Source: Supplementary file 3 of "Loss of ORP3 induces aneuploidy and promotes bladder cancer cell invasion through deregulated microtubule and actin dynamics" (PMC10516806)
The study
The authors lower ORP3 with shRNAs in Y235T cells (telomerase-immortalised human ureter epithelial cells with a normal karyotype) or over-express it in UMUC3 bladder cancer cells, and test effects on chromosome number, mitosis, the cytoskeleton, migration and invasion.

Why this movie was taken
It belongs to a set of four live-imaging movies of microtubule plus ends. The cells stably express EB3-eGFP (green), an end-binding protein that labels the plus ends of polymerising microtubules. The files carry no individual captions; from file order this is probably a Y235T cell with ORP3 knockdown (shORP3#1), but it could be another condition, including a control or UMUC3. Single panel, Zeiss LSM 710, 63x objective, 37 °C, one frame every 3 s; the printed clock runs from 0 to 120 s. Scale bar 2 µm. The text calls the measured rates mitotic, but the stage of this cell is not stated.

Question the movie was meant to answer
How do EB3-marked microtubule plus ends move in this cell, and how fast, for comparison with cells with a different ORP3 level?

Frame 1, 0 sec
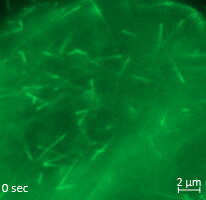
This cell is growing many microtubules at once, and EB3-eGFP marks their growing tips. Microtubules are polar polymers of αβ-tubulin. EB proteins recognise the recently added tubulin near the plus end, whose nucleotide state changes as GTP is hydrolysed, and they bind and unbind within seconds. The resulting comet is brightest near the tip, fades rearward as the lattice matures, and disappears when growth stops or the tip shrinks. Comet displacement therefore reports polymerisation, which can be compared between cells with different ORP3 levels; shrinkage is largely invisible to this marker.

Dozens of tips carry EB3, in streaks roughly 1 to 2.5 µm long, over a diffuse haze that is probably mostly unbound EB3 plus out-of-focus signal. Several streaks taper from a brighter end, which suggests their direction of growth, and fainter lines behind or between them suggest weak binding along older lattice. The tips point many ways and some cross or lie close together. I see no bipolar spindle, so the view looks more like an interphase array, although a small field in one focal plane cannot settle the stage. Some comets toward the curved cell edge seem to fan from a common area, possibly an organising site. Speed, and any ORP3 effect, cannot be read from this frame.

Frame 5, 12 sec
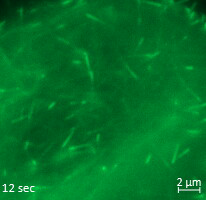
The cell is turning over its growing tips within seconds: individual microtubules polymerise outward for a few frames, then many lose their EB3. Two comets can be followed. One near the curved edge and another on the opposite side of the array each advance about 0.6 to 0.9 µm per 3 s frame until 9 s (roughly 0.2 to 0.3 µm/s, or 13 to 18 µm/min by eye). Both then cover much less ground and dim by 12 s. Slower tubulin addition gives the EB3-binding region time to mature behind the tip, so this probably marks a pause or the approach to catastrophe, although drift out of focus would also dim them.

A long diagonal comet barely advances before its EB3 fades, leaving a faint line that may be older lattice. Bright ends lead the tracked comets, confirming the inferred polarity, and their differing directions rule out whole-cell drift. Tips moving away from the suspected organising site support it without proving nucleation there.

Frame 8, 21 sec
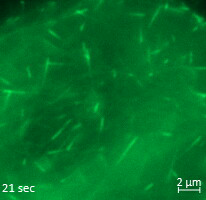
The cell is replacing the growing tips it loses, so its array stays populated while individual microtubules change state. Beside the broad hazy band, a faint spot at 12 s becomes a steadily advancing comet, covering about 0.9 to 1.2 µm per 3 s (roughly 17 to 24 µm/min by eye), faster than the two comets tracked earlier. Its EB3 streak lengthens to nearly 3 µm, as expected if tubulin is added faster than the lattice behind matures. It could be a new nucleation, a rescue or a tip entering focus.

One of the two comets that slowed and dimmed at 12 s, on the side of the array away from the hazy band, regains its EB3 by 15 s and has moved on about 0.9 µm, so that slowing was most likely a brief pause and not catastrophe. A second newcomer, in the dark region of the array, grows the opposite way to the fast comet at about 0.7 µm per frame, while a neighbour slows from about 0.8 to 0.5 µm per frame. Growth rates therefore differ between and within microtubules, so comparing ORP3 levels needs many tracks. One central streak stays almost in place from 12 to 18 s, perhaps EB3 on a paused microtubule or a bundle. I still see no spindle.

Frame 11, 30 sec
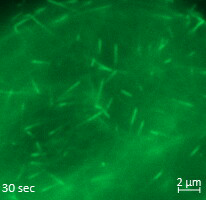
The cell's microtubules keep switching between growth, stalling and renewed growth, so no single comet gives a representative speed. The fast comet beside the hazy band drops to about 0.3 to 0.4 µm per 3 s, and its EB3 fades by 30 s, ending that run through probable pause, catastrophe or loss of focus. Left of centre, a tip stays where it crosses another EB3-marked microtubule until 24 s, then grows past it at about 0.65 and 0.9 µm per frame. Contact with the neighbour may have slowed it, but a stochastic pause would look the same.

Near the curved edge, a comet averages about 0.25 µm/s (15 µm/min) over 9 s. Several others advance 0.8 to 1 µm, then only 0.3 to 0.6 µm by 30 s; others do not slow, arguing against frame timing alone. At the bright central cluster, one tip grows in while another grows away, so overlap alone could explain it; it need not be a nucleation site.

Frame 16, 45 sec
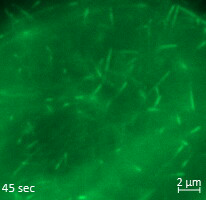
The cell keeps microtubules growing for different lengths of time, with rates that vary within each run. One tip near the centre keeps EB3 throughout, advancing about 3 µm in 15 s (roughly 12 µm/min by eye) and speeding up from about 0.45 to 0.9 µm per frame at the end. To its right, a faster microtubule gains about 4.3 µm by 42 s (around 21 µm/min), carrying a tail over 2 µm long, then nearly stalls and dims. Because one tip accelerates as the other stalls, local tubulin addition probably differs, rather than frame timing. Two neighbours lose most of their EB3 around 42 to 45 s, one after clear slowing, consistent with a pause or catastrophe.

A diffuse EB3 patch beside the central cluster outlasts the comets crossing it, and two streaks lie against it at 45 s. That weakens the simple-overlap explanation, but the patch could be an organising site or out-of-focus microtubules. Fewer tips now cross the dark oval region, possibly the nucleus. No spindle is visible.

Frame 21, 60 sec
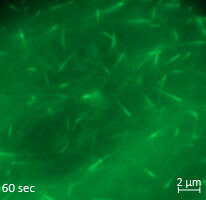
The cell's microtubules can slow and then resume growth without losing EB3, so a slow spell need not lead to catastrophe. One tip grows away from the central EB3 patch by about 0.9 µm per 3 s, drops to 0.3 to 0.4 µm from 48 to 54 s, then recovers to about 1 µm per frame. Its comet survives throughout, probably because tubulin addition continued fast enough to renew the EB3-binding region. A neighbour advances about 3.6 µm in 12 s (18 µm/min by eye) without that dip, so frame timing is not the cause.

Farther right, a third microtubule holds about 15 µm/min from 51 to 60 s while crossing another EB3-marked one, so crossing alone need not stall growth. The central patch persists as tips leave it, one of them slowly leftward, strengthening the case for an organising site. A few tips still cross the dark oval and one skirts its margin, as expected around a nucleus. No spindle is visible.

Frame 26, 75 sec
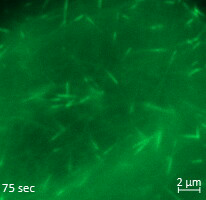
The cell now sends several growing tips leftward from the central EB3 patch, one after another, beside the dark oval. At 63 s their EB3 is a compact clump; by 66 s it has opened into separate streaks, and one tip then advances about 1 µm per 3 s until 72 s before slowing. Another grows up and left. Repeated outgrowth in more than one direction is what a centrosome or Golgi-linked nucleation site would produce, though tips passing through from another plane remain possible.

Farther left, a microtubule accelerates from about 0.7 to 1.1 µm per frame, falls to 0.5 µm by 72 s, and has only blurred, weak EB3 at 75 s. Slowing before EB3 loss again suggests a pause or approaching catastrophe, but the blur also fits loss of focus.

Toward the right, one tip averages only 10 µm/min over 15 s, whereas a neighbour covers 2.5 µm in 9 s (about 16 µm/min), so rates still differ locally. No spindle has appeared.

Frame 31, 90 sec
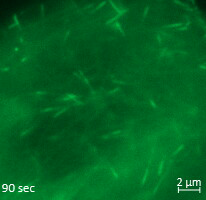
The cell now sends tips rightward as well as leftward from the central EB3 patch. From about 81 s one grows to the right, gaining roughly 0.9 µm between 84 and 87 s and then nearly stalling, while another creeps up and left at only about 6 µm/min and the leftward fan keeps renewing. Growth on both sides of the patch strengthens the case for a centrosome or Golgi-linked organising site. The patch itself loses about two thirds of its contrast between 75 and 87 s and has only begun to recover by 90 s. EB3 there may have turned over, but the tips over the dark oval also vanish and comets across the field lose sharpness in the same seconds, so a small shift in focus is at least as likely.

Beside the hazy band, a dense EB3 cluster opens into three diverging tips with different fates. One keeps its comet and grows about 2 µm from 81 to 90 s (about 13 µm/min). The other two advance only about 0.5 to 0.7 µm per frame before their EB3 fades, consistent with pause or catastrophe. Since neighbours that share a region diverge this way, state switching looks largely individual to each microtubule. There is still no spindle.

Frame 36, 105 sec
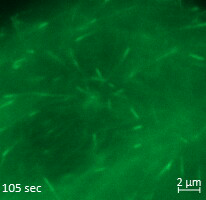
The cell now has growing microtubules spreading from the central region in most directions, the strongest evidence so far for an organising site. The central patch is back to about its 75 s contrast by 96 s, so its fading was temporary and not a lasting loss of the site. By 105 s short comets surround it, while earlier ones point away from it up-left, up-right and left. This radial pattern fits an interphase centrosome or nearby Golgi. A single, unseparated mitotic pole would also be radial, and without a centrosome or chromosome marker, and with the patch still diffuse, the site's identity remains inferred.

The up-right tip grows about 2.4 µm from 93 to 105 s (roughly 12 µm/min by eye). Of two up-left neighbours, one accelerates from about 0.5 to 0.9 µm per frame, then slows and dims by 105 s; the other barely advances between 99 and 102 s. Leftward, two comets follow nearly the same line, perhaps on bundled microtubules that guide later growth, though two tips leaving the same site could also align. No bipolar spindle is visible.

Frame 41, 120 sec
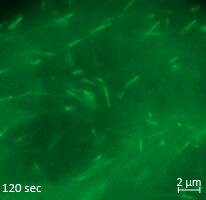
The cell keeps renewing its array from the central region while older tips run outward or stop. The EB3 patch beside the dark oval persists, and by 120 s two new, nearly parallel comets point left from it, while another streak over 1.5 µm long has appeared just to its right.

The up-right tip followed since 93 s keeps its EB3 to the end, adding about 3.3 µm (13 µm/min by eye), so its run lasts at least 27 s. An up-left tip instead grows at about 17 µm/min until 114 s, then fades by 117 s with little slowing, which suggests abrupt catastrophe or loss of focus. A third, heading upward, nearly stalls before dimming. Run length therefore varies even among tips from one region.

Leftward, another comet retraces the earlier curved path at roughly 16 µm/min, favouring bundled or guided growth. No bipolar spindle appeared in 120 s. That fits interphase but does not prove it: a related study using Y235T and UMUC3 cells enriched prometaphase cells for its spindle-orientation assay with dimethylenastron (PMC11218312), an Eg5 inhibitor that can prevent bipolar spindles from forming, and I do not know whether this cell was treated. Tips that run past or toward the patch make a simple one-pole spindle less likely. Any ORP3 effect requires comparison with many tracks from the other conditions.

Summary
The cell keeps its microtubule array populated while individual microtubules change state within seconds. EB3 binds recently added tubulin near growing plus ends, so a moving comet reports polymerisation, and its loss suggests a pause, catastrophe or departure from focus. Roughly 40 to 50 comets are detectable in most frames, slightly fewer late as the whole image dims. By 12 s some have slowed and dimmed; one of these resumes by 15 s, and newcomers are growing by 21 s, one with a streak nearly 3 µm long. From 45 to 60 s, some tips stall and lose EB3, but one slows and recovers with its comet intact. A diffuse EB3 patch beside the dark oval, possibly the nucleus, is present from the first frame and is a recurring origin of outward comets: leftward around 63 to 75 s, rightward from about 81 s, and in most directions by 105 s. The patch is faintest at 84 to 87 s, when tips over the oval also vanish, then recovers by 96 s. At 120 s new comets still surround it, while one tip has kept growing for at least 27 s. No bipolar spindle appears, so the cell is probably in interphase, although a single-pole mitotic array is not excluded.

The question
Largely answered for this cell. Plus ends move in short, mostly straight runs in many directions, with pauses, recoveries and abrupt endings. Across 80 tracked straight runs of at least 9 s, the median rate is about 10 µm/min and the middle half lies between 8 and 14. The runs followed by eye, at roughly 10 to 21 µm/min, are on the fast side because long bright comets are easiest to follow; slow ones fell to about 6, and single 3 s steps reached at least 24. The clearest evidence is the fast comet at 12 to 21 s, the neighbouring fast and slow tips at 30 to 45 s, the slow-and-recover run at 48 to 60 s, and the long run at 93 to 120 s.

This cell grows its microtubules faster than the cells in the other three movies of the set, whose medians are 7.5 to 7.8 µm/min. About 39% of its runs exceed 12 µm/min, against 2 to 7% of theirs. That would fit the proposed ORP3 knockdown, since a related study in Y235T cells reported 0.126 µm/s (7.6 µm/min) in controls and faster growth after loss of another ploidy-control gene, GJB3 (PMC11218312). It does not establish an ORP3 effect: each movie is one cell, none carries a caption, and cell line, region and focus differ. Nor do the frames show that these rates are mitotic.

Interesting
First, microtubules repeatedly emerge around the EB3 patch beside the dark oval. From 80 s on, 11 of 13 tracked runs that start near it head outward, against about six in ten earlier. It could be a centrosome, a Golgi-linked nucleation site or, less likely, a lone spindle pole. I am fairly confident that outgrowth is radial, less so about the site's identity. Co-imaging γ-tubulin or pericentrin with a Golgi marker and DNA, followed by nocodazole washout, would test this.

Second, successive comets travel nearly the same curved path left of the patch, around 96 to 120 s. New microtubules may grow along older ones, which would preserve routes for transport. My confidence is moderate, since tips leaving one site could align by chance. A whole-lattice tubulin label with EB3, or super-resolution imaging, would reveal any bundle.

Third, some tips slow before losing EB3, others slow and recover, and another vanishes around 117 s with little slowing. The cell may therefore have gradual and abrupt routes out of growth. My confidence is low, because focus loss mimics abrupt catastrophe. Faster volumetric imaging with labelled tubulin would show whether these tips pause, shrink or leave the plane.

